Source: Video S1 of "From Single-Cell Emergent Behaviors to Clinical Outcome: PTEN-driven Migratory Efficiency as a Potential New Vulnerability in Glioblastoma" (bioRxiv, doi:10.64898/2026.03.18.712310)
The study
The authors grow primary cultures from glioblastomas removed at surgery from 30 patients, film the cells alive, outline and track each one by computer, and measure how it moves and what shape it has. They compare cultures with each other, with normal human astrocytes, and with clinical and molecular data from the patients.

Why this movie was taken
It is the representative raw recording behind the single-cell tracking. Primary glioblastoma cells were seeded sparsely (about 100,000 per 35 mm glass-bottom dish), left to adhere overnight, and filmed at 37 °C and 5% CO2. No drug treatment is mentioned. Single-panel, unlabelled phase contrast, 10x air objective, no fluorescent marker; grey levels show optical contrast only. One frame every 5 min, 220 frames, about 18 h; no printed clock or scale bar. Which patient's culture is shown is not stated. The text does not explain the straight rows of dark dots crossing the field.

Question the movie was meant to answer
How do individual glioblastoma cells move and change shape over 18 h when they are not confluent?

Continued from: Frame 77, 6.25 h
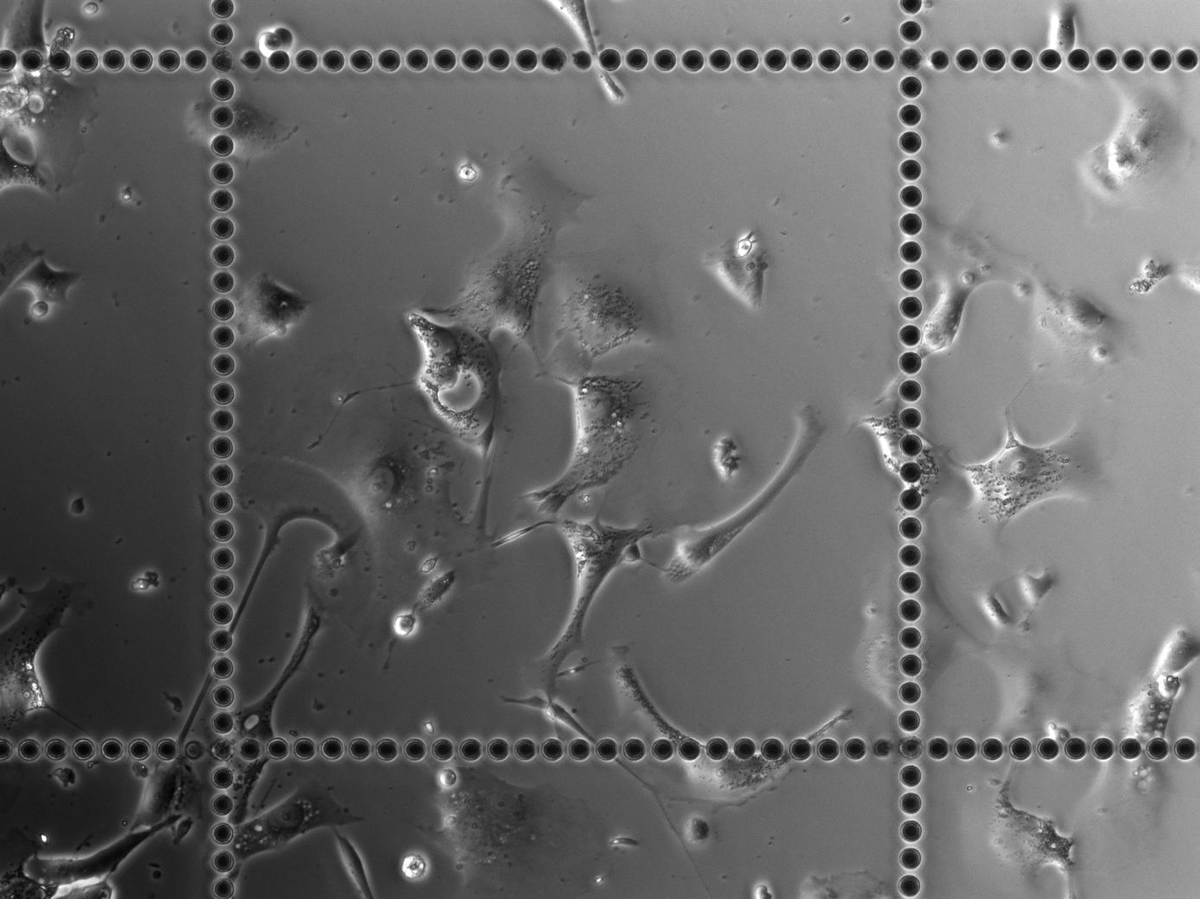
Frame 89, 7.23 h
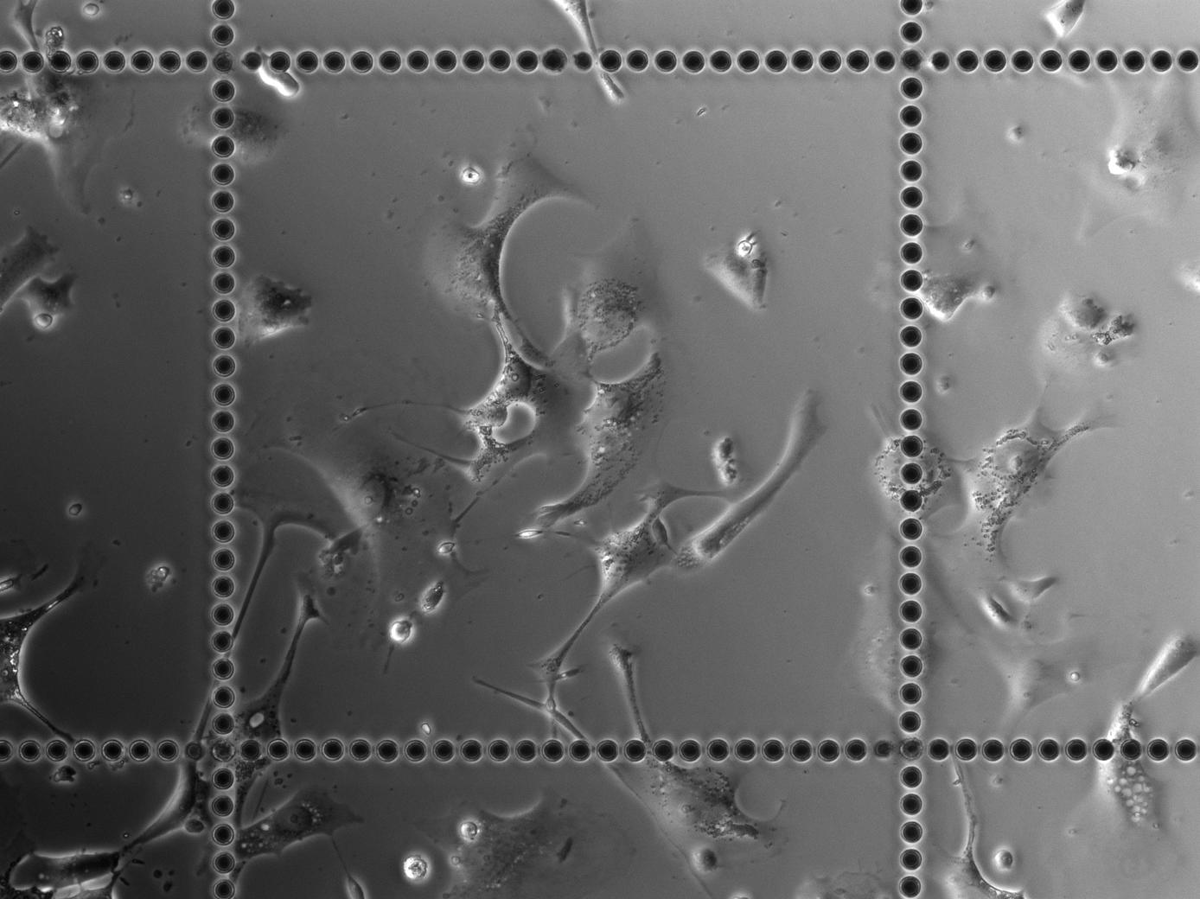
Polarity stays unstable, and the branched cell finally starts to travel. Its body shifts toward the long spindle and a thin lamella opens on that side, while its lower arm is drawn into a thin strand and its left arm stays anchored. Actin-driven spreading at one end is now probably pulling against adhesions at the others.

The upper-left granular cell weakens my reading of a settled front. Between about 6.90 and 7.07 h its right margin bows into a deep arc between anchored ends, and a thin lamella then spreads on the opposite flank. Myosin tension probably collapsed that side as assembly shifted across. Its dark neighbour's lower process, another candidate front, had already thinned to a thread by about 6.74 h.

The crescent cell loses its right arm between about 6.41 and 6.58 h, and its body moves fully past the grid row, leaving the other arm as a straight tail. Unequal adhesion release has thus turned a two-armed rear into a single one.

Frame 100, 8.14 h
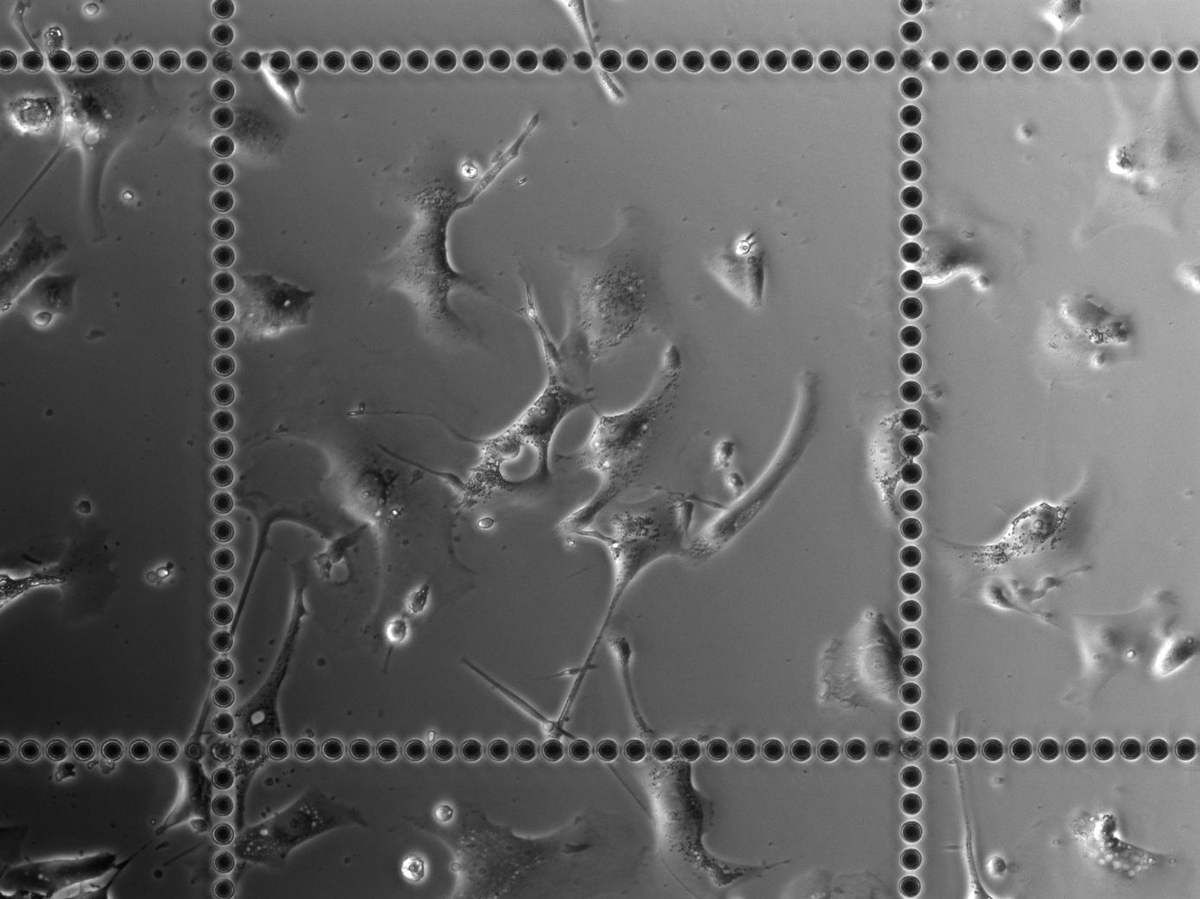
Collapse of one edge now feeds re-spreading elsewhere. Beyond the right-hand grid line, the granular cell loses its long upper arm between 7.40 and 7.56 h. Its upper margin then scallops between short anchored spikes, and by 8.14 h the body has compacted and moved away from that side. This sequence fits myosin contraction and stepwise adhesion release. The thin cell below it cycles faster: it gathers into a thick, bright body by 7.56 h, having drawn in its extension toward the grid, and re-spreads on the far side from 7.73 h, so retraction turns into displacement.

A thin cell straddling the grid line instead advances without such a collapse, its broad ruffled front leading as the opposite side withdraws.

The upper-left granular cell draws away from its dark neighbour but does not fully part from it: by about 8.05 h one thin thread still ties it to the neighbour's upper arm. Its former upper fan narrows to a spike while its body shifts toward the flank lamella, supporting the polarity shift proposed at 7.23 h. The travelling crescent cell keeps its tail, but one margin bows deeply inward, probably a turn.

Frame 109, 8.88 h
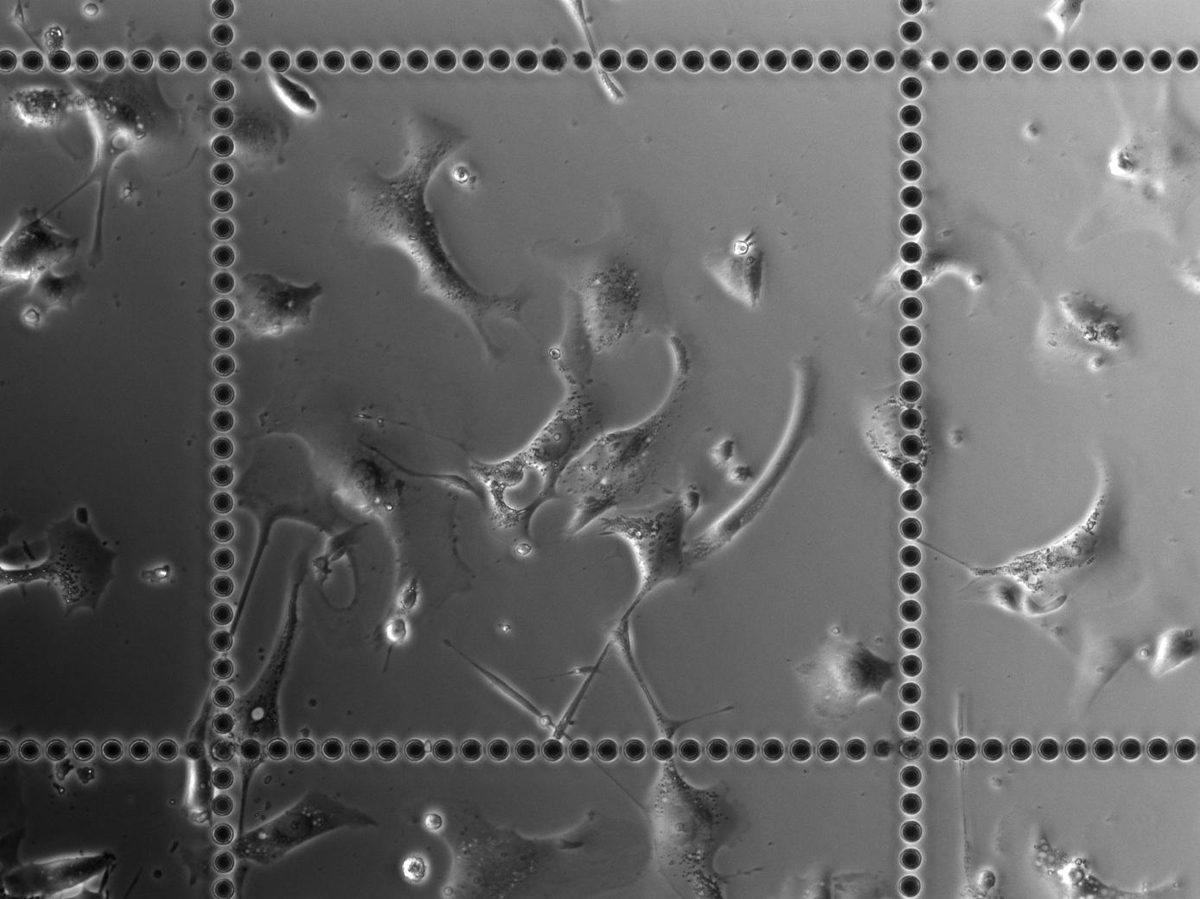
Adhesion release now reshapes several cells, but it gives little net travel. The branched cell thins the left arm that had stayed anchored until only straight retraction fibres remain by about 8.47 h, then extends a granular protrusion along the same path by 8.88 h. Its body gathers slightly toward the long spindle, probably under myosin tension, while its lower strand holds it back.

The upper-left granular cell pulls in its upper spike by 8.38 h as its body shifts toward the flank lamella. It then rebuilds a broad upper fan and stretches its lower end into a forked tip. One prong follows the thread to the dark neighbour's upper arm and meets it by about 8.55 h, so the cell is multipolar again and still in contact.

The travelling crescent cell withdraws its front arm and widens below the grid, which leaves the turn I suggested unproven. Its tail sprouts a side process from about 8.38 h, so this rear can still protrude, and its tip meets the branched cell's strand.

Beyond the right-hand grid line, the compacted granular cell re-spreads into a crescent by about 8.38 h, with a thin tail behind. The ruffled-front cell keeps advancing away from the grid line, its rear narrowing to a point.

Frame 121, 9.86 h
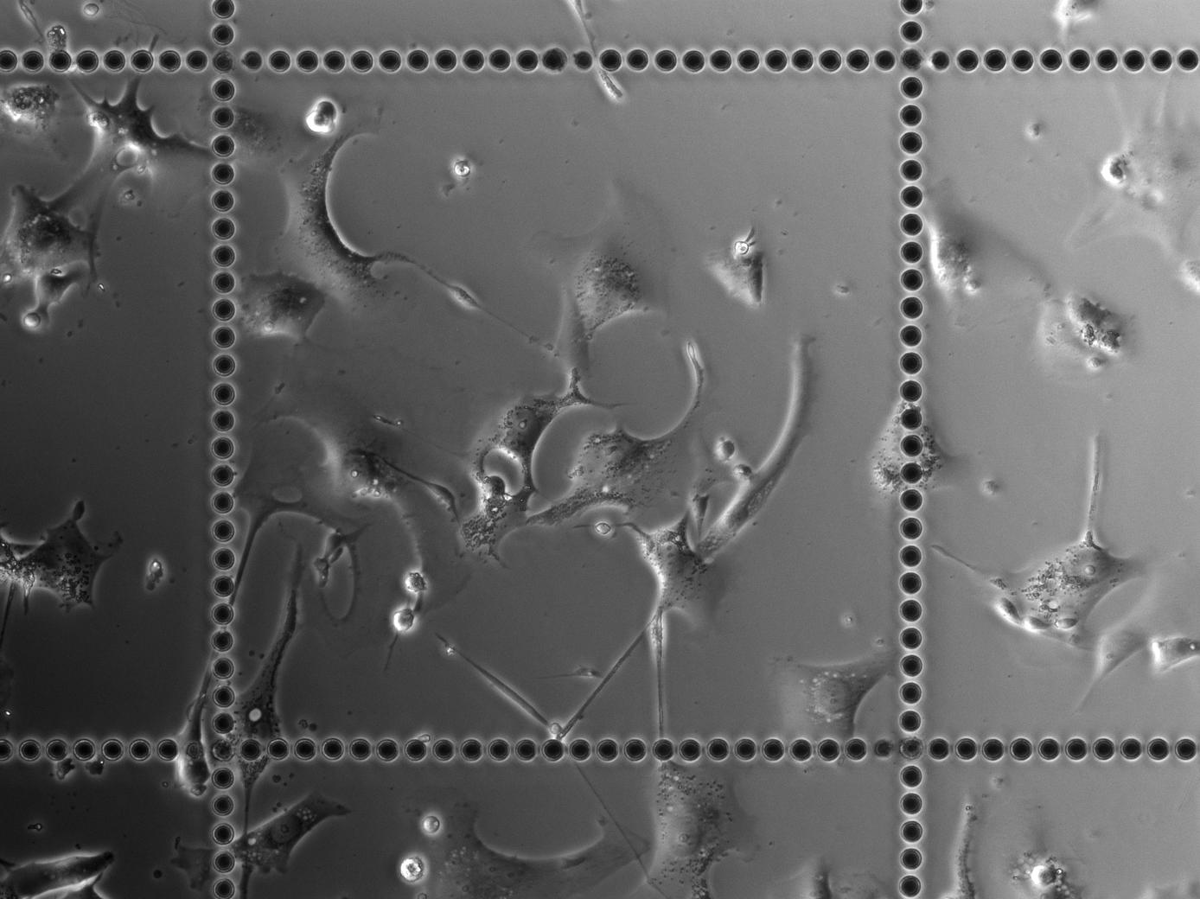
The upper-left granular cell resolves its multipolar state. Its forked lower end narrows by 9.21 h, then is drawn out along the thread that already tied it to the dark neighbour as the body moves away, so the fork became a rear. The fork's remnant persists as a swelling on this thread, probably cytoplasm left in the tail. The upper fan shrinks to a thin horn, and by 9.70 h the cell is a crescent with its lamella on the flank favoured since 7.23 h. Myosin tension probably bows the concave side between anchored ends.

The dark neighbour, still recognisable by its cell-free gap, has moved in beside the lower central granular cell; these two are now the left and right cells of a central pair. They part along their sides from about 9.53 h, opening a rounded space but remaining close at their lower ends, so contact is partly lost without dispersal.

The travelling crescent cell loses its tail's side process, and the tail straightens toward the branched cell, suggesting tension between them.

Beyond the right-hand grid line, the other crescent broadens between 9.70 and 9.86 h, leaving its upper arm as a spike. Near the upper-left grid corner, a compact cell rounds up and shifts by 9.86 h, through detachment or entry into mitosis.

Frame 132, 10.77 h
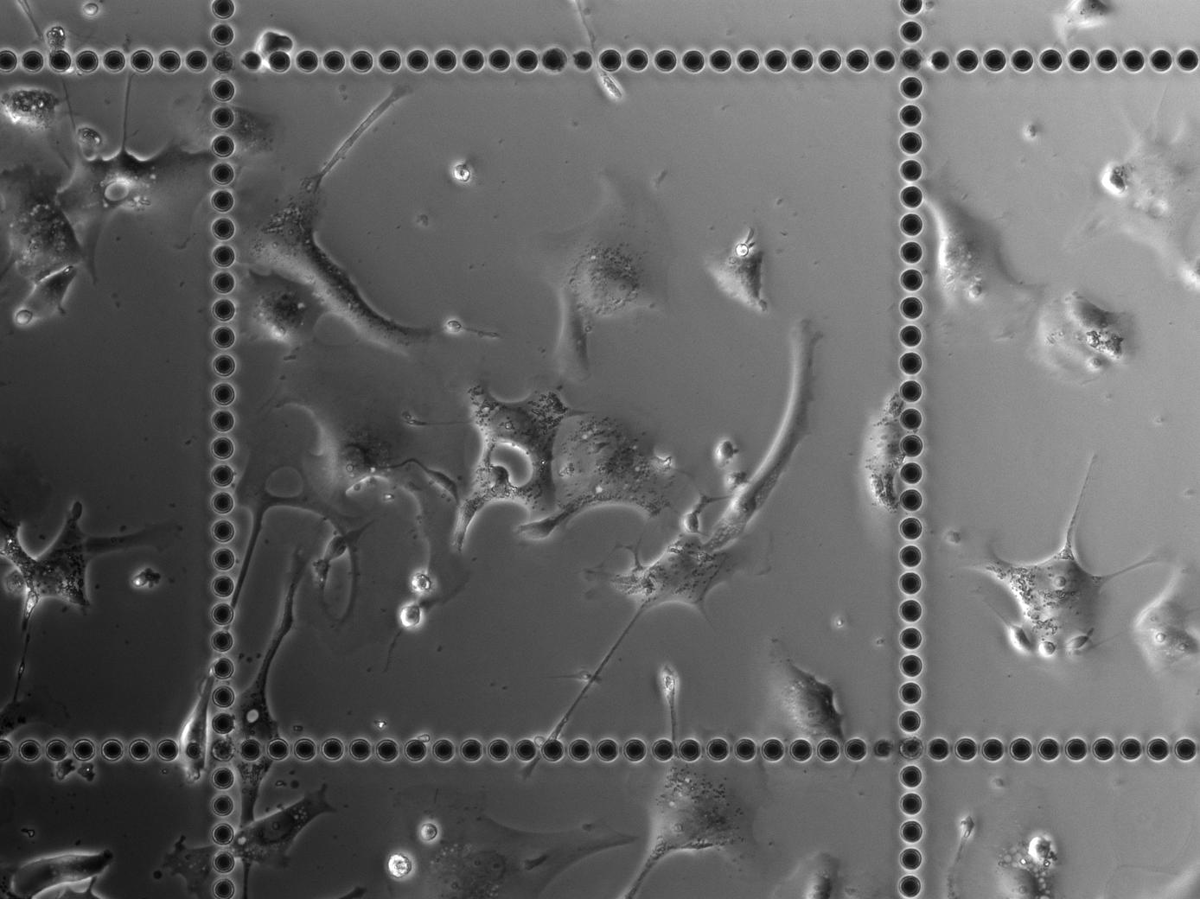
Long-held attachments now fail across the culture, and the response differs by cell. A straight process that crosses the lower grid row, belonging to another cell below, lets go at about 10.0 h and is pulled back past the row by 10.19 h. The travelling crescent's own tail holds longer: it stays taut against the branched cell until 10.68 h, then parts and shortens within one 5-min frame, leaving a swollen-tipped process still joined to the crescent below the row. Such speed fits adhesions yielding under tension, with elastic recoil. The branched cell, which had withdrawn its side arm by about 10.60 h, then elongates beside the spindle's base, still held by its own long, oblique strand.

The upper-left granular cell draws its horn into a thin process by 10.36 h and elongates along its former tail, which loses its link to the central pair by about 10.7 h. Its rear has probably become a site of renewed assembly.

The central pair closes its gap by about 10.36 h, so the separation was reversible, while the right cell collapses its upper arm. The rounded cell near the grid corner keeps drifting without dividing, which favours weak attachment over mitosis.

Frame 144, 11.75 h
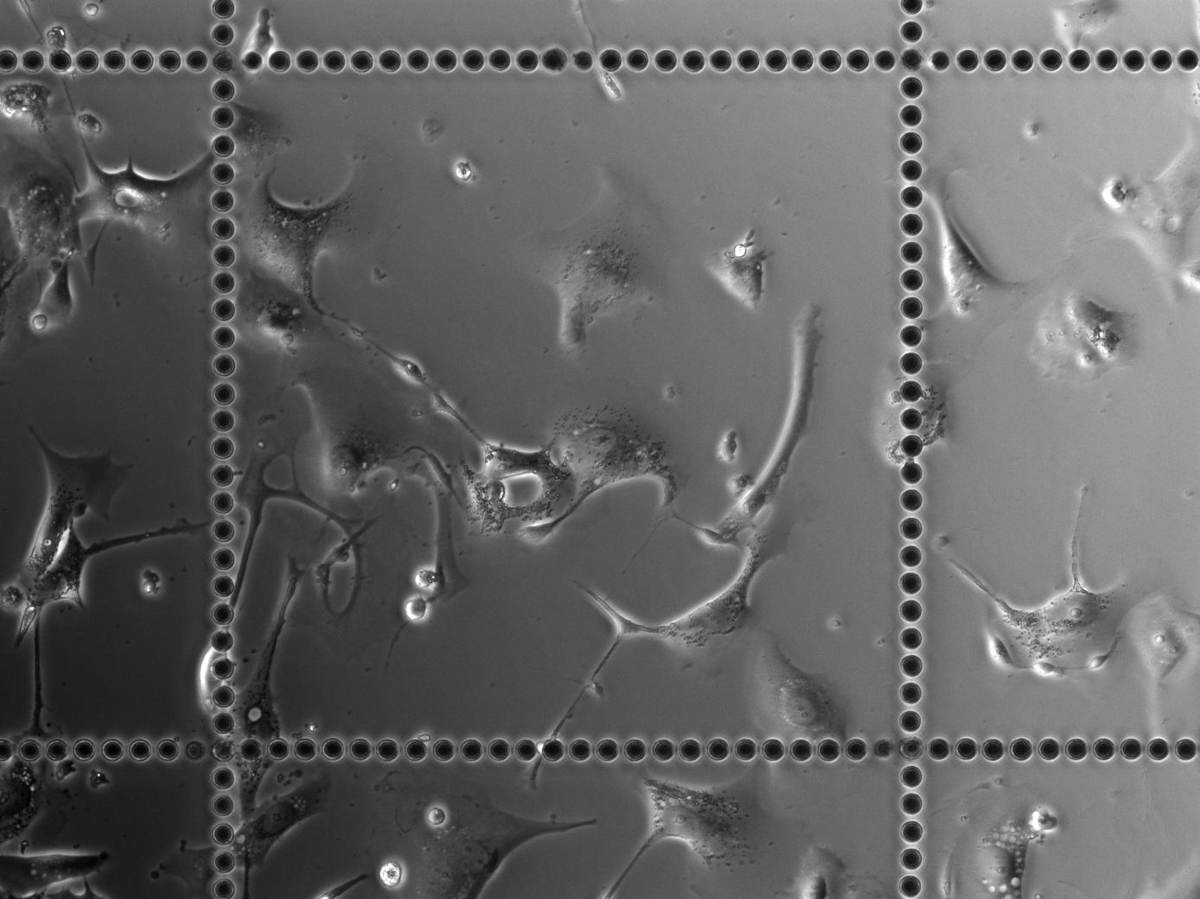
The cells pull edges inward between points that still hold, so tension reshapes them more than it moves them. The branched cell swings its body away from the central pair, its facing edge smoothing into a deep arc by 11.75 h between the long spindle's base and a forked arm. Its long strand across the lower grid row stays anchored, probably concentrating myosin tension along that arc. The travelling crescent, by contrast, reels in its released tail: the swollen tip reaches the grid row by 11.10 h and is absorbed by about 11.26 h.

The upper-left granular cell reverses again, so the renewed assembly proposed at 10.77 h did not last. It loses its upper process by 11.26 h, then builds a broad upper fan while its lower limb thins to a beaded thread. The left central cell sends an upper arm to meet this thread by about 11.4 h, then draws in its upper margin and lower arm, possibly pulling on it.

The granular cell on the right-hand grid line moves most of its body across it.

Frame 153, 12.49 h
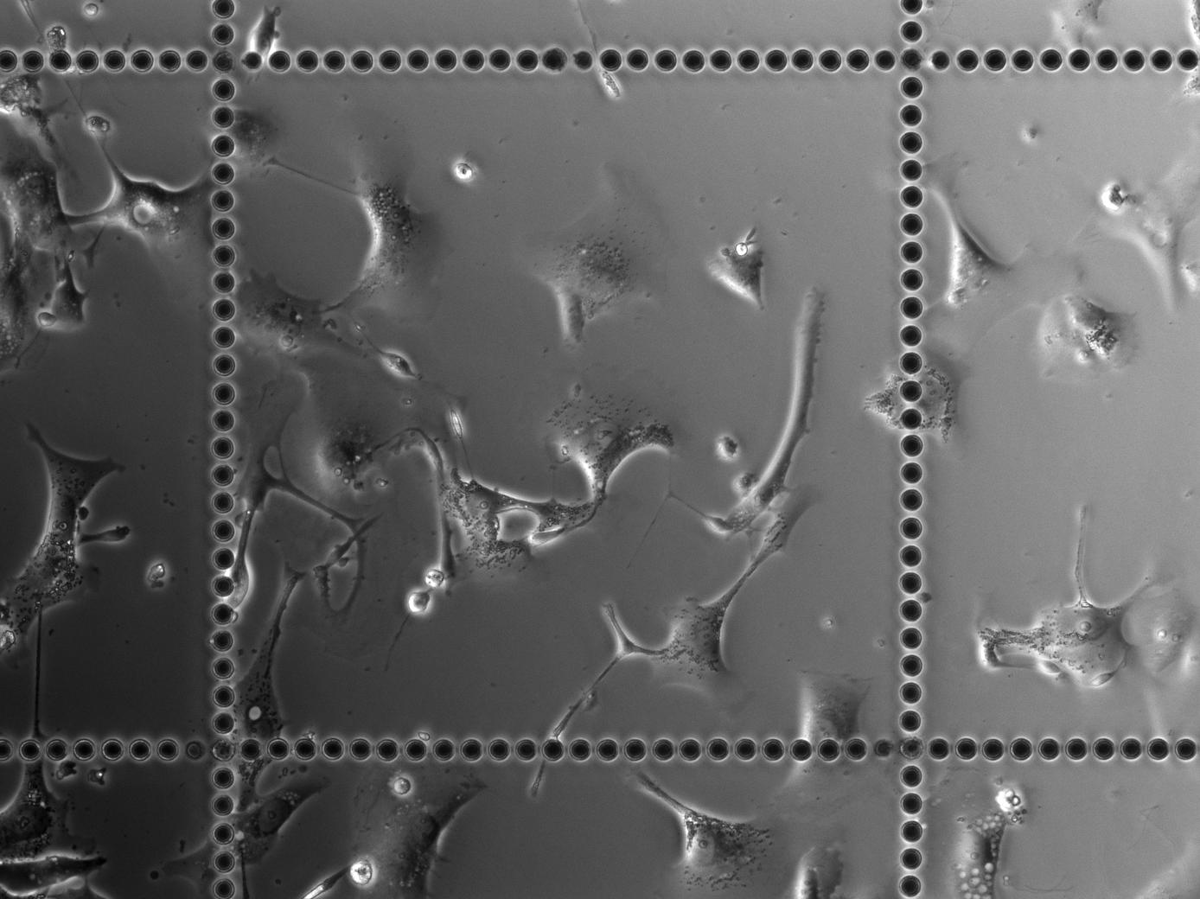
The cells turn stored tension into reorientation as long arms let go. The upper-left granular cell abandons the broad fan it had just rebuilt: its grid-facing flank thickens by 12.00 h and sweeps away from the grid line. By 12.49 h it is a crescent, its lamella facing the open glass and its concave rear held by a thin upper strand. The beaded thread breaks by about 12.16 h, leaving one swelling toward the small cell by the grid line and another on the left central cell's process, perhaps because the body's shift overloaded it.

Beyond the left grid line, a cell holds its long side arm until about 12.25 h, then reduces it to a swollen-tipped stub by 12.49 h, with little body travel. This fits adhesion failure followed by recoil and myosin contraction. The right-hand crescent likewise loses its grid-facing arm between 11.84 and 12.00 h.

The branched cell fills out its arc with a new lamella. The granular cell on the right-hand line now spreads to both sides of it.

